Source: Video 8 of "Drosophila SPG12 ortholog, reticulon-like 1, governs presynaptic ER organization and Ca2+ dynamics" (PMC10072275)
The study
The authors remove Rtnl1, the fly ortholog of the human hereditary spastic paraplegia gene RTN2, and test what this does to the ER and to calcium in the cytosol, ER lumen and mitochondria of larval motor nerve terminals.

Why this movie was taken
It is the mutant example (homozygous Rtnl1[18], a likely null allele) for ER lumenal calcium in Type Is boutons; a wild-type movie is its partner. A dissected third-instar larva is filmed live by widefield microscopy while the cut nerve is stimulated electrically at 40 Hz. These recordings were made at muscle 1, segments A4-A6. Green: ER-GCaMP6-210, a calcium sensor in the ER lumen, brighter when lumenal calcium rises. Magenta: tdTom::Sec61β, an ER membrane marker. Both are expressed in the Type Is motor neuron. Single panel; the clock runs from 00:00 to 00:39 (seconds), imaged at 10 frames per second. "STIM" marks the stimulation period. Scale bar 10 µm.

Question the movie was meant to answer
Does ER lumenal calcium in these mutant terminals change with nerve stimulation, and if so in which direction, when, where and for how long?

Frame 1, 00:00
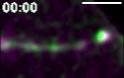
The ER lumen of this Type Is motor terminal holds resting calcium before the nerve is driven: no STIM label is on, so this is the baseline. The terminal is a chain of small boutons on muscle 1, where action potentials open voltage-gated calcium channels and trigger glutamate release. In other work, ER tubules run continuously from axon into boutons. SERCA pumps load their lumen from the cytosol, while ryanodine and IP3 receptors can release it, so firing could either fill or drain the store. Rtnl1, a hairpin protein that helps curve tubules, is missing here; less ER could mean less capacity to take up or release calcium.

Sec61β and ER-GCaMP6-210 both trace a faint, uneven strand with several swellings, so some ER still reaches these distal boutons without Rtnl1. The outermost swelling is much brighter in both markers, probably because it holds more ER; its sensor and membrane signals sit slightly side by side, which may reflect channel misalignment or movement rather than separate ER domains. The link to that swelling is barely visible, perhaps because the ER there is too thin or out of focus. Sensor brightness depends on the amount of ER as well as calcium, so the test is how each bouton changes from its own baseline at 40 Hz.

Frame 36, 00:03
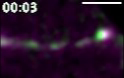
The terminal is still at rest, with no STIM label, yet the ER sensor signal settles downward: ER-GCaMP6-210 falls by roughly 15% across the boutons over these 3.5 seconds, while Sec61β falls less. Nothing is driving the nerve, and the wild-type partner shows the same early decline, so bleaching or light-adaptation of the sensor probably explains it better than calcium draining from the ER. SERCA uptake probably balances leak here, though how full the store is cannot be judged from brightness alone. On top of this slow drift, the fainter boutons flicker from one tenth of a second to the next.

Faint sensor signal intermittently bridges the last small bouton and the bright outermost one, which weakly favours a thin ER link near the detection limit over a true break, though blur from the bright bouton could contribute. The sensor-to-membrane offset keeps the same direction there and recurs in the neighbouring bouton, so channel misalignment now looks likelier than movement. The drift and flicker set the size a stimulated response must exceed, especially in the dim boutons.

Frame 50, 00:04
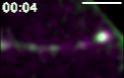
The terminal is still at rest with no STIM label, and its ER lumen shows no lasting gain or loss of calcium; the early decline in ER-GCaMP6-210 has levelled off. The sensor in the outermost bouton keeps about the same brightness. That bouton looks whiter at the end because its sensor and Sec61β signals happen to overlap more, so this should not be read as calcium entering the store. The dimmer boutons, including one proximal bouton that brightens briefly and falls back, stay within their flicker.

The sensor-to-membrane offset averages about 0.8 µm and keeps its direction, wavering by only about a tenth of a micrometre from frame to frame. A constant offset like this fits channel misalignment, not separate ER domains, and the wavering does not follow the terminal's movement. The faint sensor-channel signal along the muscle edge is probably autofluorescence or scatter, since the sensor is expressed in the neuron.

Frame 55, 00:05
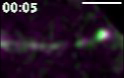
The terminal is still unstimulated, and no bouton shows a lasting change in ER lumenal calcium. ER-GCaMP6-210 holds roughly steady in the outermost bouton. Its sensor-dominated inner side is the usual channel offset from Sec61β returning after the closer overlap at 00:04, rather than calcium filling part of the lumen. The most proximal bouton brightens for about a tenth of a second and falls straight back, too brief and isolated to count as release or refilling.

The small bouton beside the outermost one ends with a somewhat stronger sensor signal, but it dimmed and recovered on the way, so this remains within its flicker. It is worth tracking as a baseline. Faint sensor signal reappears between these two boutons, adding modest support for a thin ER link, although blur from the bright bouton could still contribute. The muscle-edge signal fades while the outermost bouton stays bright, consistent with its being background rather than neuronal ER.

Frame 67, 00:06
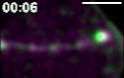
The terminal is still unstimulated, with no STIM label, and its ER lumen neither fills nor empties in a lasting way. ER-GCaMP6-210 in the outermost bouton stays bright; it ends looking slightly larger and brighter, but by no more than the variation already seen. The small bouton beside it dims, brightens again and ends fainter, so its stronger signal at 00:05 was not the start of a rise. A mid-strand bouton brightens for a few tenths of a second and falls back. Without a matching change elsewhere, this is probably noise or focus shift in dim boutons, though a small local calcium fluctuation cannot be excluded.

Faint sensor and Sec61β signals now intermittently span the link to the outermost bouton, and also the gap on the small bouton's proximal side. Because the membrane marker appears there too, a thin ER strand near the detection limit looks likelier than blur alone. Widefield images cannot show whether its lumen is continuous.

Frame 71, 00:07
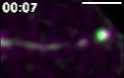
The terminal is still unstimulated, with no STIM label, and its ER lumen shows no lasting gain or loss of calcium. ER-GCaMP6-210 in the outermost bouton stays bright and ends slightly more compact, so its apparent enlargement at 00:06 was not the start of filling. The small bouton beside it alternates within tenths of a second between mainly sensor and mainly Sec61β signal. Calcium change alone would not make the membrane marker vary too, so noise, focus and movement between exposures probably account for much of this flicker.

Along the proximal strand, both markers now join the mid-strand boutons into a nearly continuous line, supporting ER running between them without Rtnl1. The link to the outermost bouton fades again, so ER there remains near the detection limit. The strand and boutons also shift together slightly, consistent with muscle or preparation movement, so any stimulated response must be followed bouton by bouton.

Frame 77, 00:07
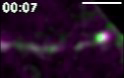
The terminal is still at rest, with no STIM label, and no bouton shows a lasting gain or loss of ER lumenal calcium. ER-GCaMP6-210 in the outermost bouton stays bright; it ends slightly smaller, which is within its earlier variation and too small to call store release. The most proximal bouton gains sensor signal for about two tenths of a second, then ends with mainly Sec61β signal. That resembles its earlier brief brightening, so noise or movement remains likelier than a calcium event.

Both markers now bridge the small bouton and the outermost one in most of this interval, the strongest support so far for a thin ER strand reaching the tip without Rtnl1. The gap on the small bouton's proximal side is still mostly unlabelled, so ER there may be sparser or out of focus. Sensor-channel signal along the muscle edge rises without a matching rise in the boutons, again pointing to background.

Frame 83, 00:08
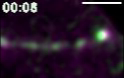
The terminal is still unstimulated, with no STIM label, and its ER lumen shows no sustained calcium change. ER-GCaMP6-210 in the outermost bouton swells and shrinks by small amounts from one tenth of a second to the next and ends about where it began. At the very end, the small bouton beside it and two mid-strand boutons all look more compact and sensor-rich at once. Earlier flickers were mostly isolated, so this shared change could be the first hint of a lumenal rise. It has lasted only one time point, however, and the strand has shifted too, so sharper focus or movement is at least as likely. It counts only if it persists.

Faint Sec61β signal now crosses the gap on the small bouton's proximal side in some of these moments, favouring sparse ER there over a complete absence. The link to the outermost bouton is again intermittent.

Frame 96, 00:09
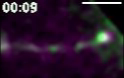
The terminal is still unstimulated, with no STIM label, and its ER lumen holds its calcium without a lasting change. The compact, sensor-rich look shared by three boutons at 00:08 did not persist: the small bouton beside the outermost one soon shows mainly Sec61β, and the mid-strand boutons fade and recover at different moments. That earlier hint of a lumenal rise can be dropped in favour of focus, noise or movement. ER-GCaMP6-210 in the outermost bouton stays within its earlier range.

At the end, sensor signal extends from the outermost bouton toward its small neighbour, where it meets a strand carrying both markers. This adds support for a thin ER link persisting without Rtnl1. Sensor-channel signal over the nearby muscle and its edge rises at the same moment, however, so background probably strengthens the apparent link, and it should not be read as calcium spreading between boutons.

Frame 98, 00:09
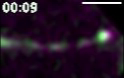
The terminal is still unstimulated, with no STIM label, and over these two tenths of a second its ER lumen shows no sustained gain or loss of calcium. ER-GCaMP6-210 in the outermost bouton stays within its earlier range. The most proximal bouton ends with more sensor signal and the strand beside it also looks slightly more sensor-rich, but this appears only at the last time point. Similar brightening there has faded within tenths of a second before, so it is not yet a lumenal rise.

The sensor extension from the outermost bouton disappears together with the signal along the muscle edge, confirming that background inflated that apparent link at the end of the last note. A much fainter bridge then returns while nearby background is low, so a thin ER strand there remains plausible without Rtnl1, though blur from the bright bouton could contribute.

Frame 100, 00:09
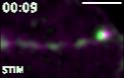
Nerve stimulation has just begun: the STIM label appears at the last time point, so this terminal can have fired only about four action potentials at 40 Hz. In other work, each spike opens presynaptic calcium channels within milliseconds, so cytosolic calcium is probably already rising, although neither marker here reports it. The ER lumen shows no coordinated response yet. Moving calcium into or out of it through SERCA or release channels may take longer to build a detectable change.

The small bouton beside the outermost one gains ER-GCaMP6-210 signal as STIM appears, but the gain is within its resting flicker. The most proximal bouton had already lost its brief brightening before the label came on, so that was neither a lasting rise nor stimulated release. The outermost bouton stays bright, with its usual sensor-to-membrane offset. Faint Sec61β still spans the gaps on both sides of the small bouton, supporting sparse ER there.

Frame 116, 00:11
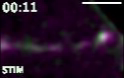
The ER lumen loses sensor signal along the whole terminal during the 40 Hz train, the first change to exceed resting flicker and to be shared by every bouton. ER-GCaMP6-210 holds near rest for about 0.7 s, then falls within about 0.2 s and stays low to the end, averaging about 35% below rest. The outermost bouton drops about 30%, the small bouton beside it about half, and the mid-strand and most proximal boutons about 20-35%. Sec61β stays within a few per cent of rest and the terminal barely shifts, so loss of focus, movement or loss of ER would not explain it.

Calcium leaving the store through ryanodine or IP3 receptors faster than SERCA refills it is the simplest calcium reading; similar sharp lumenal decreases were seen in about 10% of nerves with this sensor (PMC7438849). The main alternative is acid: firing lowers presynaptic pH by about 0.1 unit in fly larval boutons (PMC4282566), and a matching change in the ER lumen would dim the sensor. Neither cause is reported directly here.

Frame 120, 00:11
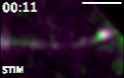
The ER lumen regains part of its sensor signal as 40 Hz firing continues, but it remains below rest. ER-GCaMP6-210 averages about 20% below its resting level across the boutons over these last 0.4 s, compared with about 35% below at the deepest. The outermost and mid-strand boutons come back furthest, to about 85% of rest, while the small bouton and the most proximal one remain about 30% down, and all of them still flicker strongly between frames.

Sec61β stays near its resting level on average, so the persisting deficit is not simply defocus or movement, although the outermost bouton is stretched at the very last time point and muscle-edge background rises then. If the fall was calcium release, SERCA uptake may be starting to catch up as spikes keep supplying cytosolic calcium, or release may be fading. If it was lumenal acidification, the partial return is less expected while firing continues, but four noisy frames cannot decide. No bouton shows filling above rest.

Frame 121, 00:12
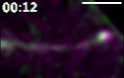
The 40 Hz train has just ended, as the STIM label is gone; it was on for about 2.1 s, or roughly 84 spikes. The ER lumen is still depleted of sensor signal at this moment: ER-GCaMP6-210 averages about a quarter below rest, with the outermost bouton about 30% down and the small bouton and distal mid-strand bouton down by nearly half. Sec61β is also slightly low in this frame, so a little of the drop may be focus, but much less than the sensor shows.

The most proximal bouton is the exception, at about its resting sensor level, but single-frame brightening there has come and gone before, so it is not evidence of refilling. Cytosolic calcium should start to fall now that entry has stopped, and SERCA can return calcium to the store. In other work on fly motor terminals the ER lumenal rise is slower than the cytosolic one, peaking five or more seconds after stimulation (PMC7438849). The coming seconds test whether this mutant ER only refills or goes beyond rest.

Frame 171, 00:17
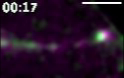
The ER lumen recovers toward its resting level in the five seconds after the train. ER-GCaMP6-210 averages about 83% of rest in the first second and just over 90% from 00:13 to 00:17. The outermost bouton brightens steadily, from about 83% to 93%, which looks like a gain only because it starts from the dip; it does not exceed rest. The small bouton beside it is slowest, reaching about 84%. The mid-strand boutons are back near rest, with brief sensor-rich moments around 00:14. Sec61β changes little, so sharper focus does not explain the return.

SERCA refilling a partly drained store over a few seconds fits this time course. So would recovery from acidification, which in fly boutons outlasts the cytosolic calcium signal (PMC4282566). The wild-type partner behaves differently: after a smaller dip its sensor is already about 45% above rest at 00:15-00:17. Here the ER shows refilling without that net filling, so activity-driven uptake looks weak in this mutant terminal, on one recording of each.

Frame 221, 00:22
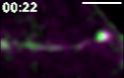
The ER lumen is back at about its resting calcium signal by ten seconds after the train, with no rise above it. ER-GCaMP6-210 averages within a few per cent of rest over 00:17-00:22 in the outermost, mid-strand and most proximal boutons. The small bouton beside the tip remains about 12% low, but its Sec61β is lower by a similar amount, so bleaching or focus can account for that. The dip during firing has therefore been made good, probably by SERCA if it was calcium loss.

The small bouton and the mid-strand boutons still alternate between sensor-rich and Sec61β-rich looks, and the most proximal bouton brightens toward the end, but these swings match resting flicker. Cytosolic calcium has probably long been near rest, leaving little extra for SERCA to load. The wild-type partner keeps climbing over this same stretch, to about 60% above rest, so the flat signal here is a clear difference between the two recordings.

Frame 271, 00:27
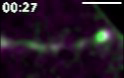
The ER lumen stays close to rest about fifteen seconds after the train, neither filling clearly nor draining. ER-GCaMP6-210 in the outermost bouton averages about 98% of its resting level; its look changes between compact and broad, but the brightening around 00:26-00:27 comes and goes within tenths of a second and is no larger than resting variation. The mid-strand boutons run about 5-12% above rest and the most proximal slightly above it, while the small bouton remains slightly low.

Those small mid-strand gains could be the start of weak SERCA loading, but they are no bigger than the early drift seen before stimulation and not shared by all boutons. The sensor in the outermost bouton is close to the display ceiling, which could hide a small rise in its core, although the dip during firing was plainly visible there. The simplest reading is that uptake and leak are in balance again. Over the same period the wild-type partner is about 80% above rest.

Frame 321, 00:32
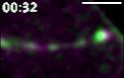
The ER lumen remains near its resting calcium signal about twenty seconds after the train. ER-GCaMP6-210 averages within a few per cent of rest across the boutons, at about 103% in the outermost one, and the small changes in that bouton's outline are flicker rather than filling or emptying. Sec61β has meanwhile declined by about 8%, probably from bleaching or a slow focus change, so the strand looks more sensor-rich than a change in the sensor alone would make it.

The small neighbouring bouton falls to mainly Sec61β just after 00:27 and looks more sensor-rich over the last second or so, and the mid-strand boutons vary, all within the range seen before stimulation. A plateau at rest fits SERCA uptake matching leak, with the firing-induced deficit repaid and no detectable surplus stored. At 00:32 a thin Sec61β strand spans the gap on the small bouton's proximal side, strengthening the case for sparse ER there without Rtnl1.

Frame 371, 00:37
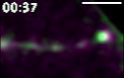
The ER lumen may now be creeping slightly above its pre-stimulus signal, about twenty to twenty-five seconds after the train. ER-GCaMP6-210 averages about 8% above the level of the five seconds before firing: about 8% in the outermost bouton, 12% in the most proximal and 16% in the mid-strand boutons, which are strongest around 00:35-00:36. The small bouton beside the tip does not join in and stays about 13% low. Sec61β remains slightly below its own baseline, so the gain is not simply more ER in focus.

Slow SERCA uptake into a refilled store could give such a rise. It is small, however, and only brings the sensor back to roughly its brightness in the opening seconds, so slow recovery from light-induced dimming is a serious alternative. The wild-type partner is nearly double its resting level by now. At 00:36 faint Sec61β runs from the small bouton to the tip, while the proximal strand is nearly continuous, further supporting a thin ER connection without Rtnl1.

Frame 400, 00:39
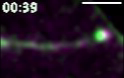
The ER lumen ends the recording with its store intact and at most a small surplus, about 27 seconds after the train. ER-GCaMP6-210 averages about 10% above the five seconds before firing, about 8% in the outermost bouton and 20% in the most proximal, while the small bouton beside the tip is still about 12% low. Sec61β also brightens over this last stretch, so focus probably adds to the late gain, and the final sensor level only matches the opening seconds. A weak, slow SERCA uptake is possible but not secure.

The wild-type partner, stimulated in the same way, ends at about twice its resting sensor signal. This mutant terminal therefore shows a transient loss during firing and recovery, without the large delayed filling, though one recording of each cannot give an average effect. Both markers end as an almost continuous strand up to the small bouton, with a faint link to the tip, so sparse ER persists without Rtnl1.

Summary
Each spike in a motor terminal lets calcium in through presynaptic channels. SERCA can pump some of it into the ER, and ryanodine or IP3 receptors can release it. In this Rtnl1 mutant, ER-GCaMP6-210 declined by roughly 15% in the first few seconds, as it also did in the wild-type partner and probably from bleaching or light adaptation, and then flickered around a flat baseline to 00:09. The 40 Hz train ran for about 2.1 s, from late 00:09 to late 00:11. About 0.7 s into it the sensor fell in every bouton, to about 35% below rest on average, while Sec61β stayed almost unchanged.

The sensor partly recovered before the train ended, reached just over 90% of rest by 00:13-00:17, and was back at rest by about 00:17-00:22. From 00:32 to 00:39 it ran about 8-10% above the pre-stimulus level, no brighter than in the opening seconds. No large filling followed. Sparse ER persisted along the strand.

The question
Yes: ER lumenal sensor signal changes with stimulation, and the clear change is a transient fall. It starts at about 00:10.7, is deepest around 00:11, is shared by all boutons (about 20-50%, largest in the small bouton beside the tip, about 30% in the outermost), and recovers over a few seconds after the train. Near-constant Sec61β argues against movement or defocus. Calcium release outpacing SERCA is the simplest calcium explanation, but acidification of the terminal could dim the sensor, and this movie cannot separate them. A later rise is at most about 10% and insecure. In the wild-type partner, a smaller dip (about 18%) gave way to a slow climb to about twice rest by 00:39, so delayed filling looks strongly reduced here, on one recording of each.

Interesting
1. The mutant response is mainly a loss where wild type mainly gains. Similar sharp falls occurred in about 10% of nerves in earlier work with this sensor, whereas triple mutants lacking Rtnl1, ReepA and ReepB had larger lumenal rises in Type Ib boutons (PMC7438849). The mutant Type Ib movie of this study also dips and recovers, while the wild-type one rises. I have good confidence in the dip, less in its cause. A lumenal pH sensor, ryanodine and IP3 receptor block, and SERCA block would test it.

2. ER between boutons looks broken in single frames, but averaging over time shows both markers running through the gaps, with Sec61β in the gap proximal to the small bouton at about a third of that bouton's peak. A thin strand is likely without Rtnl1; lumenal continuity is unknown. Photobleaching a lumenal marker in the tip and measuring recovery would test it.

3. The small bouton, with little ER, loses about half its signal, the most of any. A small store might drain proportionally further for the same activity. Confidence is low, because dim boutons are noisy. Comparing dip size with ER amount across many boutons and genotypes would test it.

